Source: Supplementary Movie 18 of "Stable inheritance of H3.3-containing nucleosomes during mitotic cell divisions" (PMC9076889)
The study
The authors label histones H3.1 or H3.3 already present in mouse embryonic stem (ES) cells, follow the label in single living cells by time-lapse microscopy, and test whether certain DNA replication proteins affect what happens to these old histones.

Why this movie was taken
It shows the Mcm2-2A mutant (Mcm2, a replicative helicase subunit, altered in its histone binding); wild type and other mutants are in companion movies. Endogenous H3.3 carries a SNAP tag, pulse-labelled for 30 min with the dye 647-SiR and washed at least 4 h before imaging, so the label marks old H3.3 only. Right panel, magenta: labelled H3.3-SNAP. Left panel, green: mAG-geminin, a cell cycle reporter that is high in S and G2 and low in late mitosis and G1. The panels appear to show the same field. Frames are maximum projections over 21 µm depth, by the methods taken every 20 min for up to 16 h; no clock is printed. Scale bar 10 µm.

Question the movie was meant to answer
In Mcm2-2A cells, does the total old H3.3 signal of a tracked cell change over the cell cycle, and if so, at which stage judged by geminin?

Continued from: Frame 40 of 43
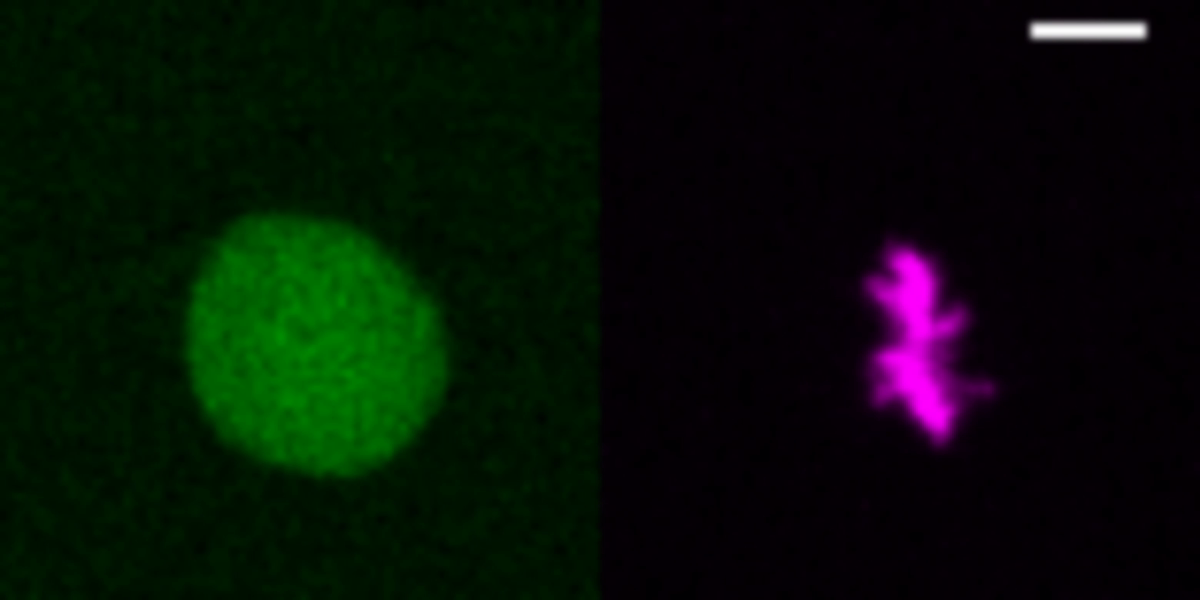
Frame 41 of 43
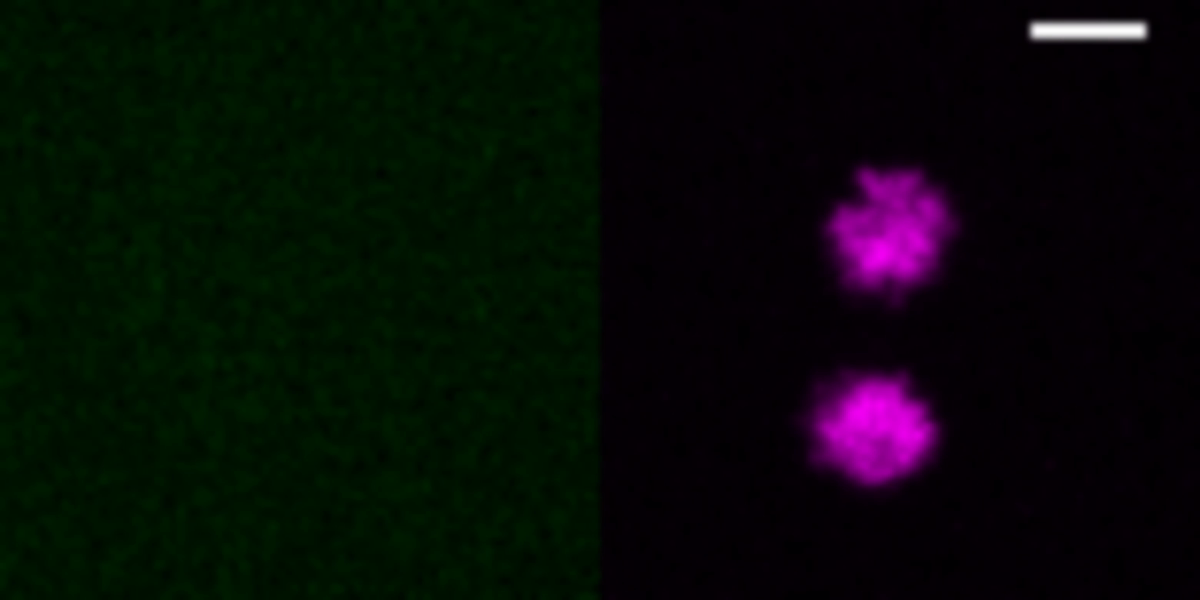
The cell has completed anaphase within 20 min and is now in telophase or just leaving it. Its sister chromatids form two separate masses, each about 11 µm across and about 17 µm apart, with no bridge or lagging chromosome visible. Geminin falls to background in the same interval, as expected when APC/C-Cdc20, then Cdh1, sends it to the proteasome. Dilution cannot explain a loss this complete.

Both daughters inherit old H3.3 at broadly similar brightness, though one is somewhat brighter. That could reflect tighter packing or orientation, so unequal inheritance is not established. Each mass is dimmer than the plate, as expected from sharing a fixed pool and perhaps early decondensation. This drop per cell is partition, not evidence of histone loss, and the label remains on chromatin.

The masses are lumpy and rounded, with no nucleolar hole yet. They lie apart nearly along the former plate's length, rather than across it, so the spindle probably rotated before anaphase or the daughters moved afterwards.

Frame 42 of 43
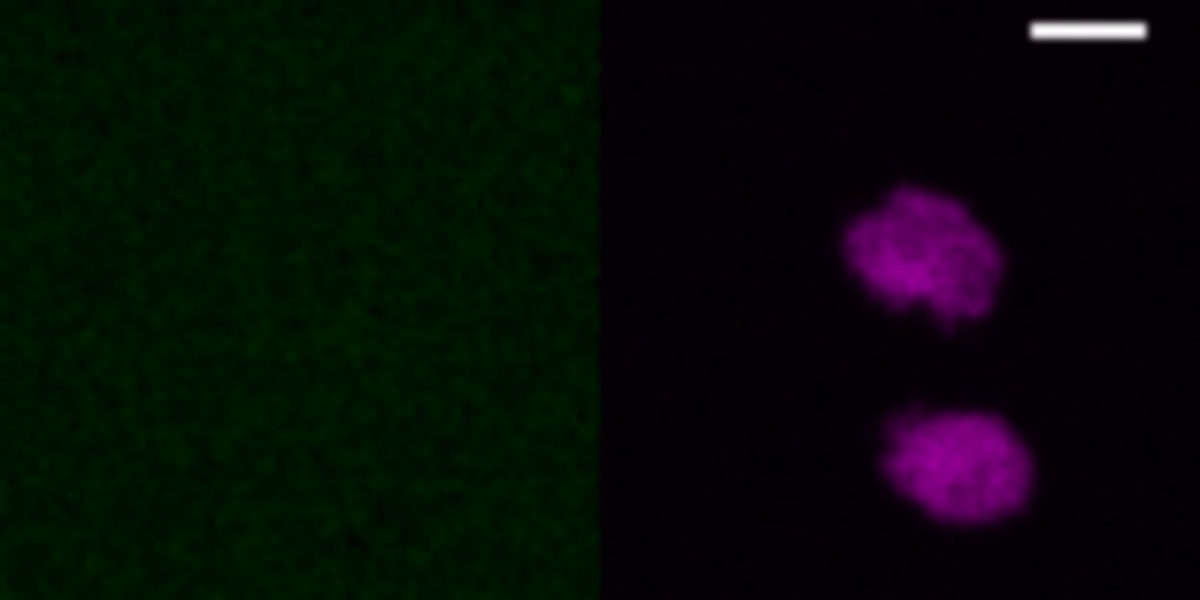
The daughters are leaving mitosis and entering early G1, with their chromatin decondensing as their nuclei expand. Within 20 min the lumpy, compact masses become smoother ovals, each going from about 11 to 13-14 µm long. Nuclear envelopes have probably re-formed and are importing protein, which would drive this swelling. Geminin stays at background in both, as expected while APC/C-Cdh1 keeps destroying it.

Old H3.3 dims markedly in both daughters together, and no label appears outside the nuclei. Unpacking the same pool into a larger volume lowers a maximum projection strongly, so this is probably the reverse of the brightening at the metaphase plate rather than histone loss. The sisters are now closer in brightness, which favours packing or orientation over unequal inheritance as the cause of their earlier difference.

One daughter shows faint H3.3-poor patches, possibly nucleoli re-forming. The pair shifts by several micrometres but stays about 18 µm apart.

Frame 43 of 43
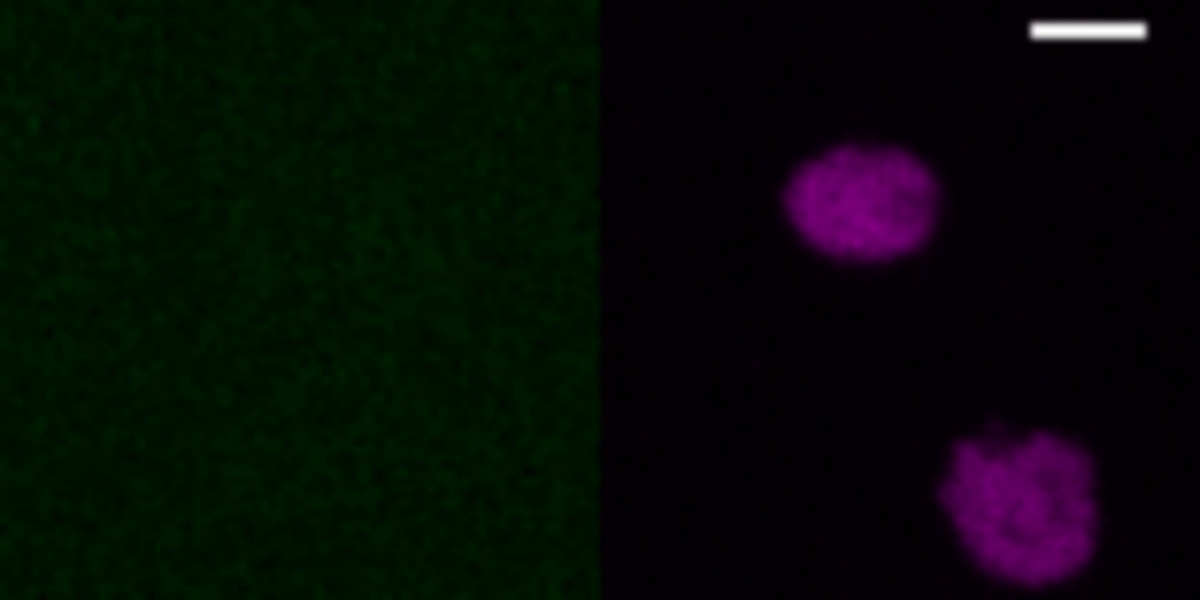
The daughters are now in early G1 and moving apart, their nuclei going from about 18 to 29 µm apart in 20 min, each shifting 6-7 µm. This probably reflects the two cells re-spreading and crawling after division; a remaining midbody bridge would not be seen with these markers. Geminin stays at background, so APC/C-Cdh1 is probably still active.

One nucleus loses its notch and becomes a smooth, compact oval whose old H3.3 brightness holds steady. Its sister swells from about 10 to 13 µm in its shorter dimension and gains a cleft facing its sibling. Old H3.3 dims by about a fifth in the swelling nucleus while its summed label does not fall, so the sister that was slightly brighter is now the dimmer one. This reversal supports packing, not unequal inheritance, as the cause of their brightness differences.

Across the cycle, old H3.3 brightness falls mainly because the nucleus spreads. The projected sum stayed nearly flat through most of the geminin rise, fell by about a tenth as geminin neared its plateau, and the two daughters together now hold about what the mother held just before mitosis. Division therefore shares the label rather than losing it. Whether the late fall is real loss needs summed z-sections and bleach correction.

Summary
The SNAP dye marks a fixed pool of old H3.3 that the cell can keep, lose or share between daughters, while geminin reports APC/C activity. The mutant cell starts in G1 or very early S, with geminin at background. Geminin becomes detectable by about 2 h, is clear by 4 h, climbs until about 10 h and then plateaus, so S and G2 probably fill most of this period. Meanwhile the nucleus grows from about 15 to as much as 21 µm wide, its projected area nearly doubles, and mean old H3.3 brightness falls by about half, mostly through spreading. Chromatin coarsens at about 12 h 40 min. By 13 h the nuclear envelope has broken down, and condensed chromosomes carry the label at a metaphase-like plate. By 13 h 20 min the sister chromatids have separated and geminin has been destroyed. Both daughters inherit similar amounts of old H3.3, and by 14 h their nuclei have expanded and moved apart in early G1.

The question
The movie answers this partly. Summed over the projection, old H3.3 falls about 6% before geminin is clear (frames 1-5), then stays nearly flat while geminin rises from barely detectable to about three quarters of its plateau (frames 7-27, about 2 h to 8 h 40 min). It then falls about 11% as geminin nears and reaches its plateau, probably late S or G2 (frames 28-34, 9 to 11 h), and changes little up to mitosis. The daughters together hold about what the mother held just before mitosis (frames 42-43), so the drop per nucleus at division is sharing, not loss. There is no abrupt S-phase loss. The late fall may be slow loss, bleaching or a thicker nucleus, since these are maximum projections; the bright plate reflects condensation and is partly saturated. The wild-type companion cell declines by about 10% over a similar part of the cycle, so this cell gives no evidence of a Mcm2-2A-specific effect. Summed z-sections, bleach correction and many cells are needed.

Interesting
First, an H3.3-poor crescent lies beside the nucleolus (frame 31), and geminin is strongest there at first but not an hour or two later. It could be sparse chromatin or a domain with faster H3.3 turnover. The crescent is visible, but its cause is uncertain. Single z-sections with a DNA dye and total H3.3 staining would separate these.

Second, the interphase nucleus repeatedly forms clefts that relax within 20-40 min, and one daughter has a cleft at 14 h. Companion cells, including wild type, also bend or indent, so this is probably not specific to the mutant. Undifferentiated stem cells are reported to lack A-type lamins at the lamina and the actin cap over the nucleus, while keeping basal stress fibres [PMC3344930], so other cytoskeletal forces probably indent a soft nucleus. The deformation is clear, the cause a guess. Actin and microtubule imaging, drug treatment and lamin A expression would test it.

Third, the daughters separate within about 15° of the metaphase plate's length (frames 40-41) rather than across it. The spindle may have rotated before anaphase, or the daughters may have moved afterwards. The mismatch is fairly certain in projection, the mechanism is not. Three-dimensional imaging every minute with tubulin and membrane markers would decide.

